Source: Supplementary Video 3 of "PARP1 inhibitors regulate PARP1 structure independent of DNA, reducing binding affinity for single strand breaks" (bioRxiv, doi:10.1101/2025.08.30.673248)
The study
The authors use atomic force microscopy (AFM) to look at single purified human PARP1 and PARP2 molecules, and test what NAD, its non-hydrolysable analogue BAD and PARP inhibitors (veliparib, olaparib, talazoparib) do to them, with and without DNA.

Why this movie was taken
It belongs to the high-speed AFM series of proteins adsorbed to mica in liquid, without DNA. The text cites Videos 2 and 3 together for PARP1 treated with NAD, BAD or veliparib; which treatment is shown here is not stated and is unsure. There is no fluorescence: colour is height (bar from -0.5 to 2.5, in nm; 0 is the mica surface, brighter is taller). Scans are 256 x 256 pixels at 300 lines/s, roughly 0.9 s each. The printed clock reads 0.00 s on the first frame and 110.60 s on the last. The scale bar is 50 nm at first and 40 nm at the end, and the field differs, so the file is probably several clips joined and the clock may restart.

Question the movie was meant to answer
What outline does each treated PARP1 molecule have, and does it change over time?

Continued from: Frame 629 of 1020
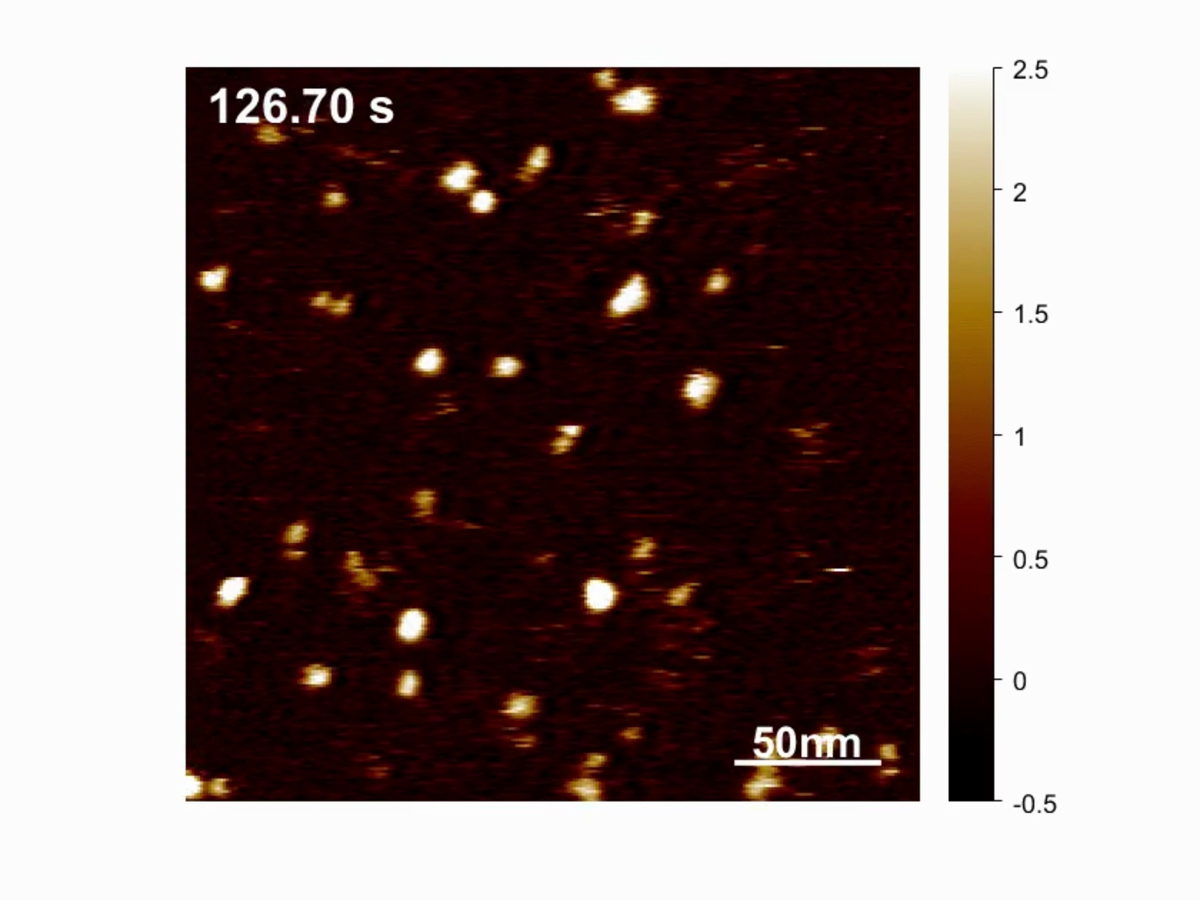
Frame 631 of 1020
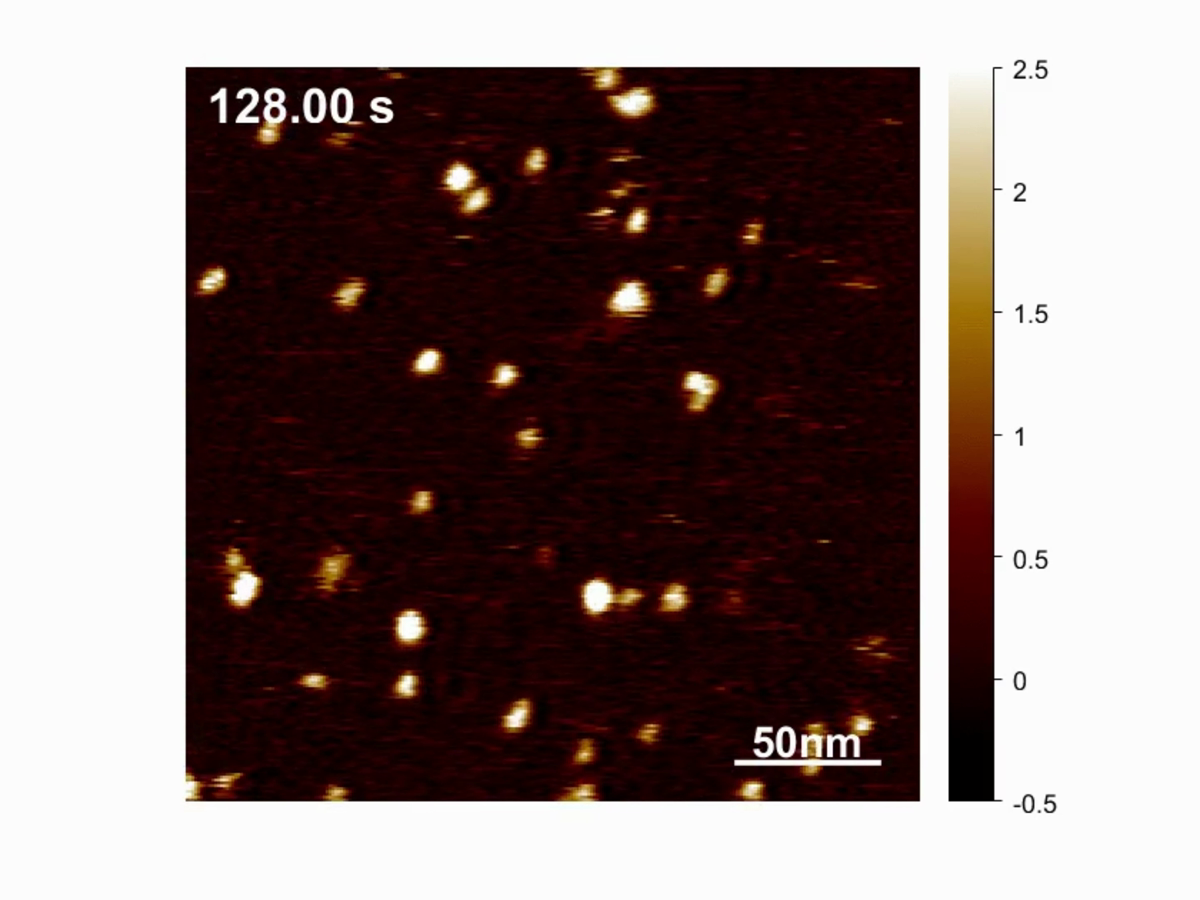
Flexible PARP1 candidates can swap outlines within 1.3 s, roughly one scan on this clock, so the changes are too fast to show intermediate states. The upper-left candidate goes from two low lobes to one compact, still low particle about 10 nm wide and about 6 nm away. This third closing fits linked domains repacking, but a fragment leaving or movement under the tip would look similar.

The former rod becomes broad and roughly triangular, while the particle below it goes from nearly round to two-lobed, so its recent rounding was not a settled fold. Neither change has yet lasted beyond a single scan.

The two firmest candidates stay compact and about 64 nm apart, even with a small particle now about 11 nm from the right one. Low material also lies against the tall left-edge molecule, whose main body stays compact, again favouring a neighbour over an unfolding domain. The upper pair remains two particles, about 10 nm apart, so their contact has not become a merger.

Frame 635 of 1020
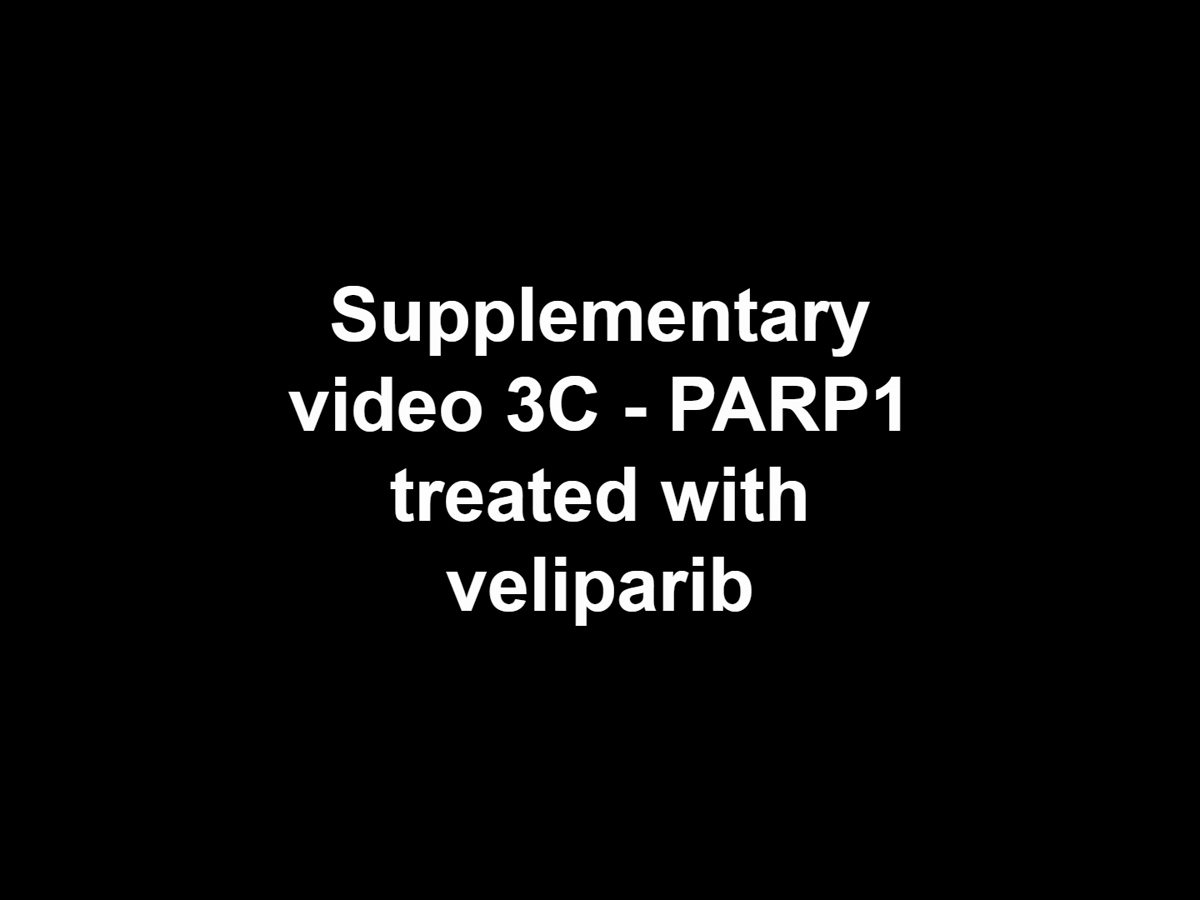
The PARP1 molecules followed so far leave the record here: their last scan, at 128.00 s, is held unchanged before a title announces clip 3C, again PARP1 treated with veliparib. The broad former rod and the two-lobed particle below it therefore remain single-scan outlines, with no evidence that either persisted. The finished clip, 3B, carried the same veliparib label, so what follows is a second field under one treatment and not a ligand comparison.

That still tests something: outlines seen in both fields belong to veliparib-treated PARP1 in general and not to one patch of mica. In other work, full-length PARP1 without DNA lets a compound confined to the nicotinamide site bind beneath the folded HD, but shows no measurable binding of the larger BAD (PMC5829251), and veliparib leaves the HD of the isolated catalytic domain almost unperturbed (PMC7913765). Veliparib might therefore leave linked domains both packed and free to move. Compact, two-lobed and switching molecules in the next field would fit this, but without an untreated control here they would not show a veliparib effect.

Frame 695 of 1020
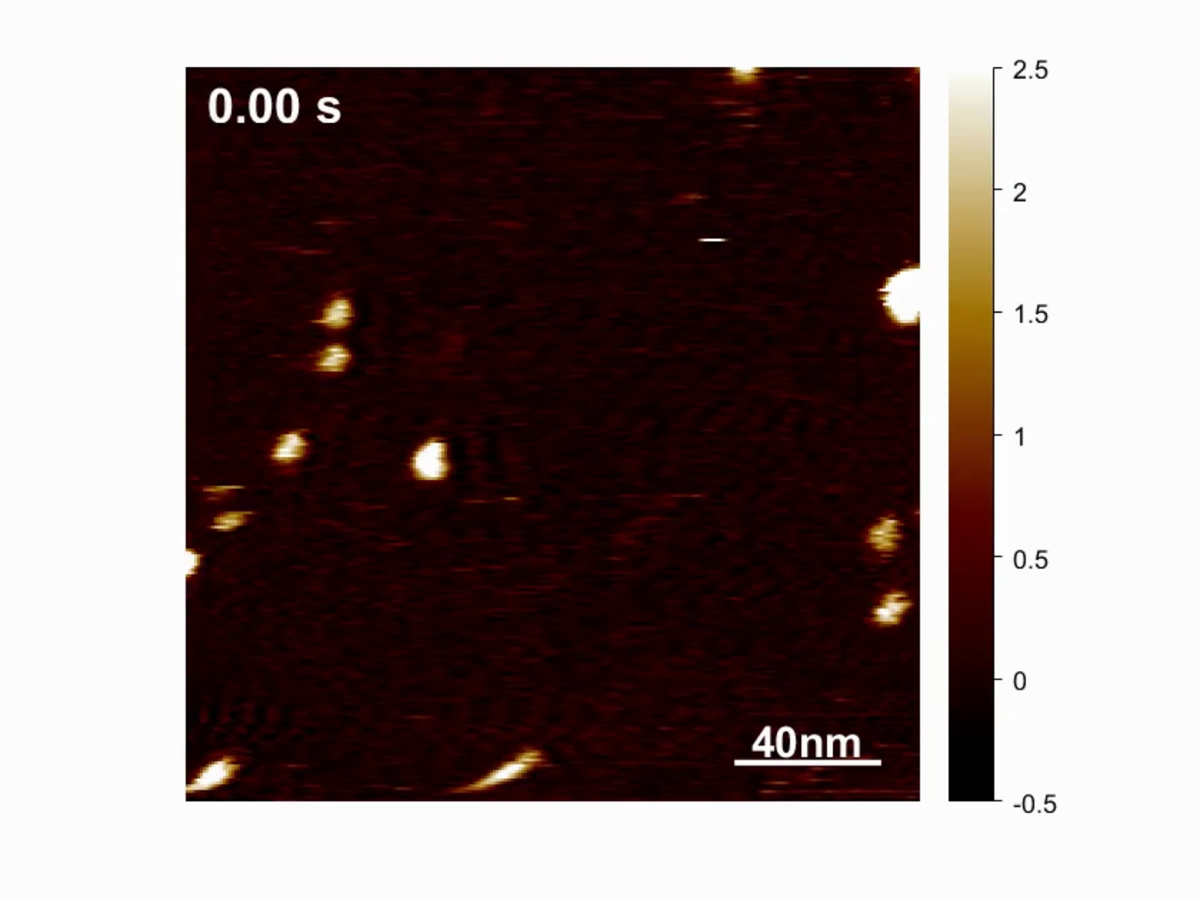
PARP1 with veliparib now comes into view as a new population, with the clock restarted, so this single scan gives outlines but no dynamics. The best candidate for one whole molecule, left of centre, is compact, about 10 by 12 nm, and reaches the 2.5 nm height limit. That fits packed domains, possibly with veliparib beneath a folded HD. It closely matches the compact particles of the previous clip, which had the same treatment, so compactness repeats between fields; whether veliparib causes it is another matter.

The population is again mixed. Several particles are only about 8-9 nm wide and lower, including two 12 nm apart at upper left and two 21 nm apart near the right edge. Each pair could be separate proteins, fragments or linked domains; whether they move together will help decide. A larger tall particle at the right edge, about 16 nm high in outline, may be a cluster or one PARP1 lying more spread out.

Two tapered shapes along the bottom, one about 24 nm long, share the same slant, so scan distortion is likelier than extended PARP1.

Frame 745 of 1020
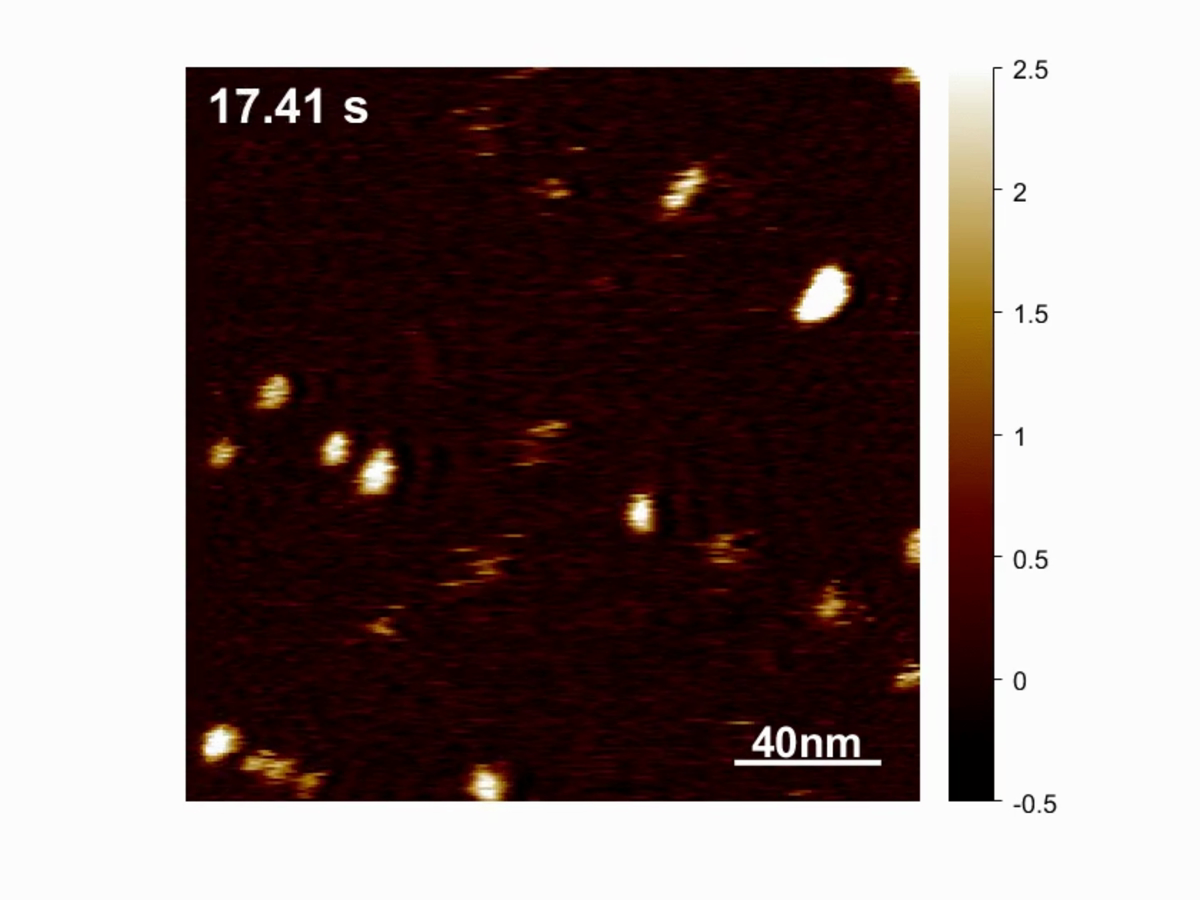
PARP1 with veliparib behaves as a mixed, mobile population again, not a single locked form. The best single-molecule candidate slides about 14 nm yet remains 10-13 nm across and at the height limit throughout, so its domains probably stay packed, as they did in the previous clip. A smaller protein appears to close in on it, from about 39 to 13 nm, but none is seen there at 8.2-9.2 s, so its identity is unsure.

The earlier pairs look unlinked: the upper-left one has broken up by 3.07 s, and the right-hand members drift apart. The tapered bottom particles are already round by the next scan, confirming scan distortion.

The large tall particle moves inward while becoming rod-like, two-lobed, then tapered, about 20 nm long. Several associated proteins turning together would fit, but its footprint of about 200 nm² overlaps that of untreated PARP1 molecules in the paper's other clips, so one flexible PARP1 cannot be set aside. The left-edge protein trails low spots at 9.22 s, is compact by 11.26 s, then becomes a field of streaks at 13.31 s as it shifts toward a neighbour near the bottom and is compact again a scan later. Fast movement under the tip therefore explains at least part of its spreading.

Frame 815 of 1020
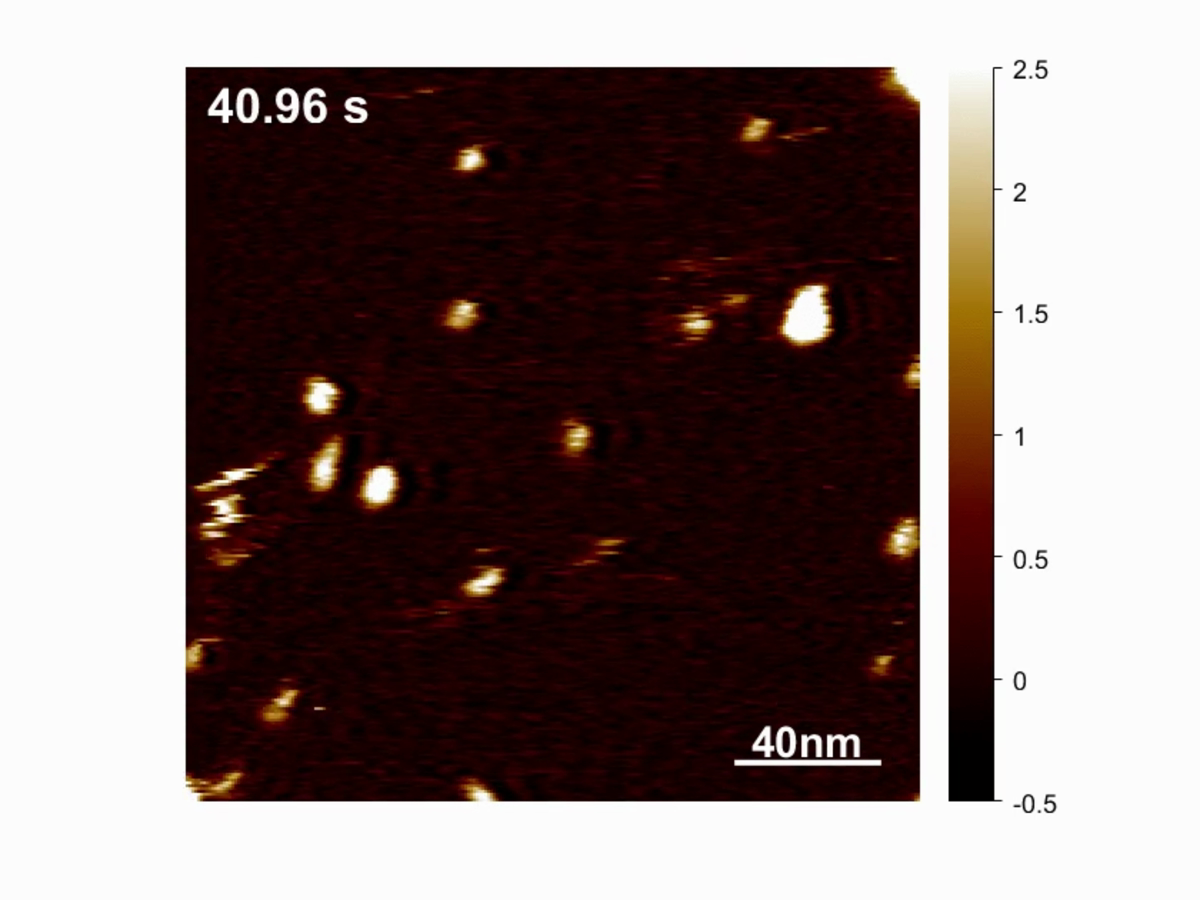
The best single-molecule candidate for veliparib-treated PARP1 now barely moves, yet keeps its compact outline, about 10-12 nm across and at the height limit. It dwells in place after sliding earlier, so packing again does not depend on how firmly mica holds it. The small protein that closed to 13 nm then sits about 16-19 nm away, so their approach did not become a merger.

A second small particle arrives by 25.6 s, moves under that neighbour by 36.9 s, then is gone as the neighbour remains elongated, about 15 nm long. The two may have joined, or the newcomer may be the streaked mobile protein at the left.

The large particle stays one bulky body, changing from oval to pear-shaped, while a smaller protein comes within 15 nm and ends 30 nm away. A central two-lobed particle at 33.8-36.9 s is not recognisable at the end, leaving flexible PARP1 or a passing pair equally possible.

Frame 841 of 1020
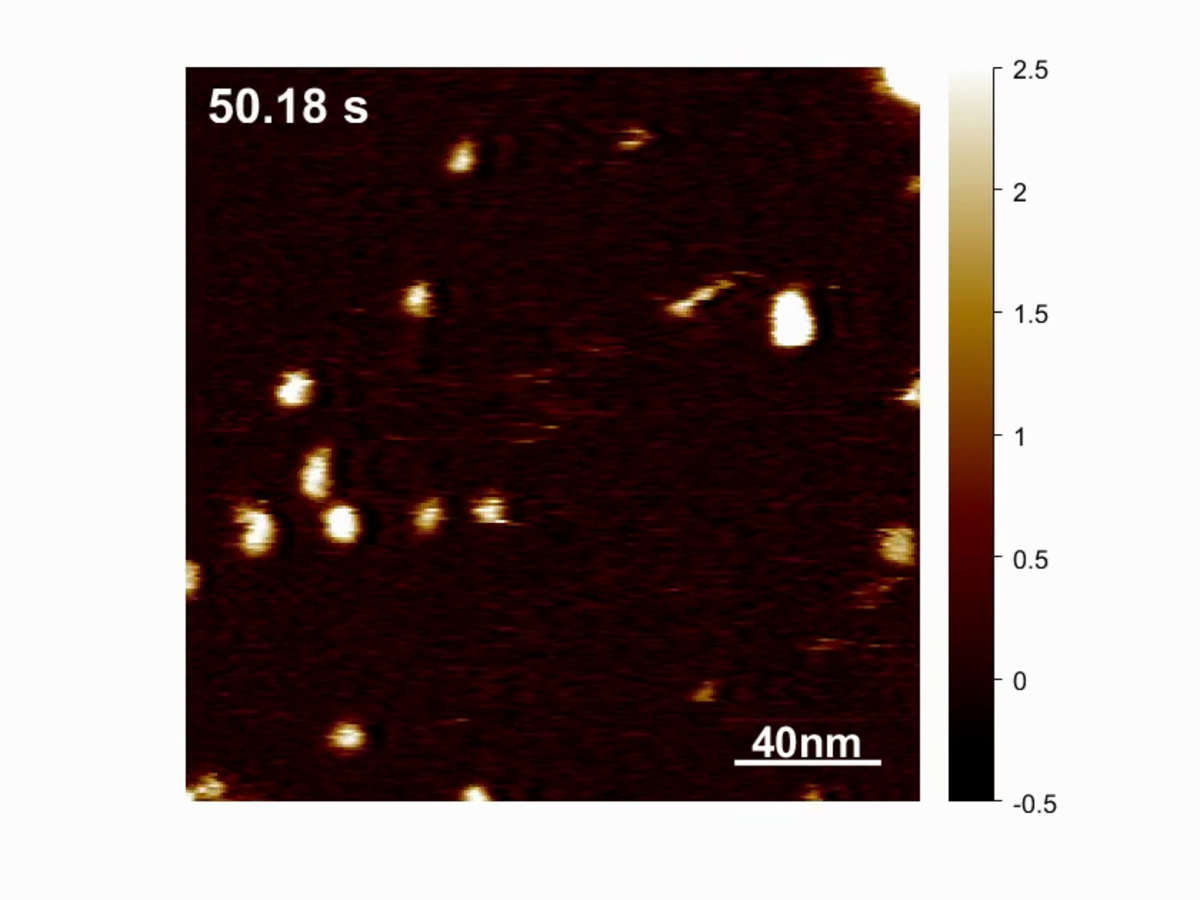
PARP1 with veliparib keeps its compact outline through a close encounter with a neighbour. The best single-molecule candidate works around the elongated particle beside it, moving about 15 nm in all. The two nearly fuse at 48.13 s, about 12 nm apart centre to centre, then separate to 15 nm by 50.18 s. The candidate ends round and at the height limit and its neighbour still elongated, so this looks like brief contact or crowding, without lasting binding or refolding.

The mobile protein at the left offers this clip's clearest possible packing event. It goes from streaks to a low, spread shape, shows two spots about 10 nm apart at 47.10 s, and ends as a taller, crescent-like body. Linked domains gathering together would do this, but so would two proteins joining, or one mobile protein becoming better anchored and so better imaged.

Two small particles nearer the centre swap places too freely to identify. Veliparib therefore has not stopped proteins moving or outlines varying, though without an untreated control its effect remains unknown.

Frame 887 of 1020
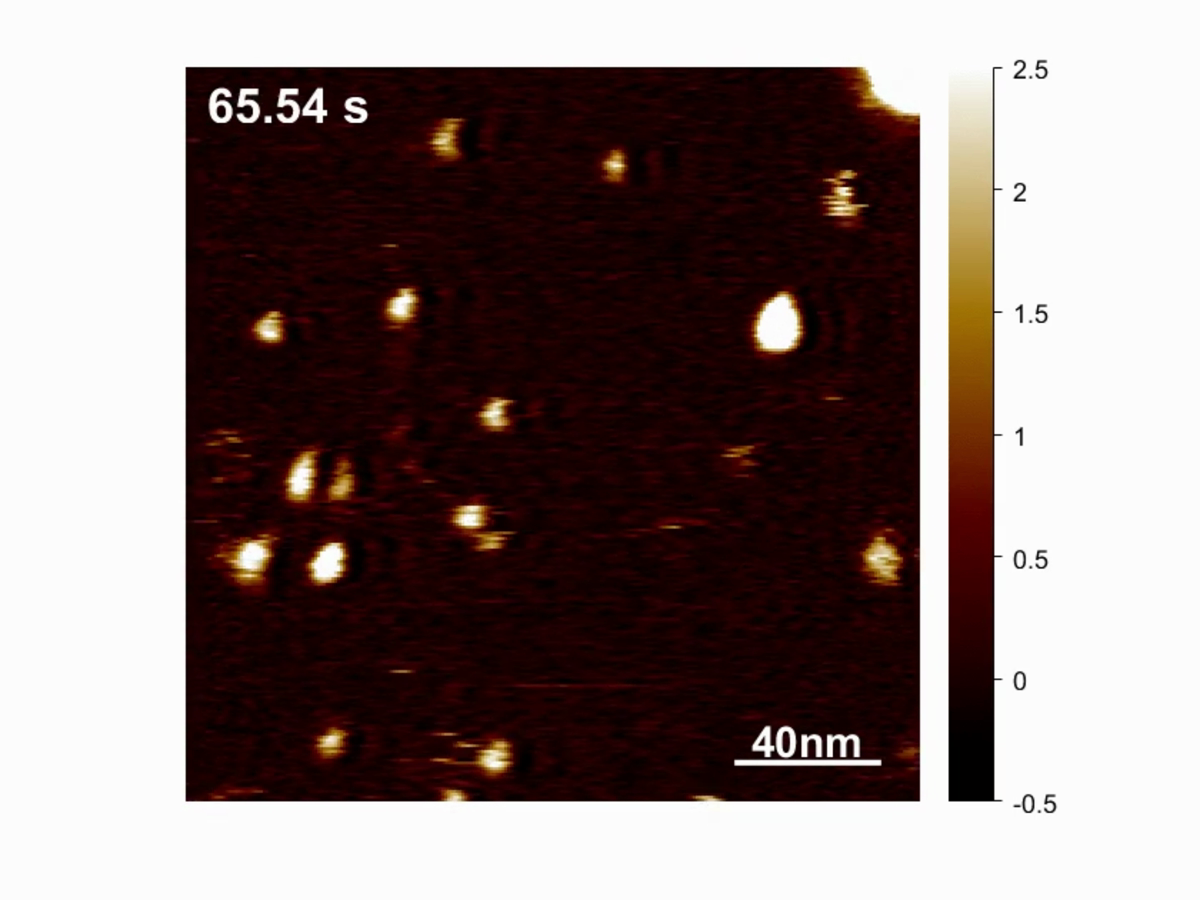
Two upper-left proteins in the veliparib clip meet and one is lost, so what could pass for one PARP1 opening is better read as an encounter. A tall compact protein and a smaller one, first clear at 56.3 s, lie about 20 nm apart through 59.39 s. At 60.42 s they are two low spots some 13 nm apart, and from 61.44 s a single smaller particle remains. One member probably desorbed or slid away.

The mobile protein at the left alternates between gathered and spread several times: about 19 nm long at 53.25 s, a two-lobed chain of 23 nm at 56.32 s, broad at 60.42 s, compact between. Its earlier packing was therefore reversible, as linked domains or a loose cluster would allow.

The best single-molecule candidate stays compact while moving from about 16 to 24 nm away from its elongated neighbour, confirming that their contact was brief. That neighbour gains a companion about 11-12 nm away, preceded by streaks at 54-56 s, so a newcomer is likelier than an earlier partner separating.

The large particle briefly takes on a visitor: a mobile protein nears it at 51-52 s, its outline stretches to about 25 nm at 53.25 s, and it is whole again by 55 s. Drift also brings a much bigger saturated body into the far corner, probably an aggregate.

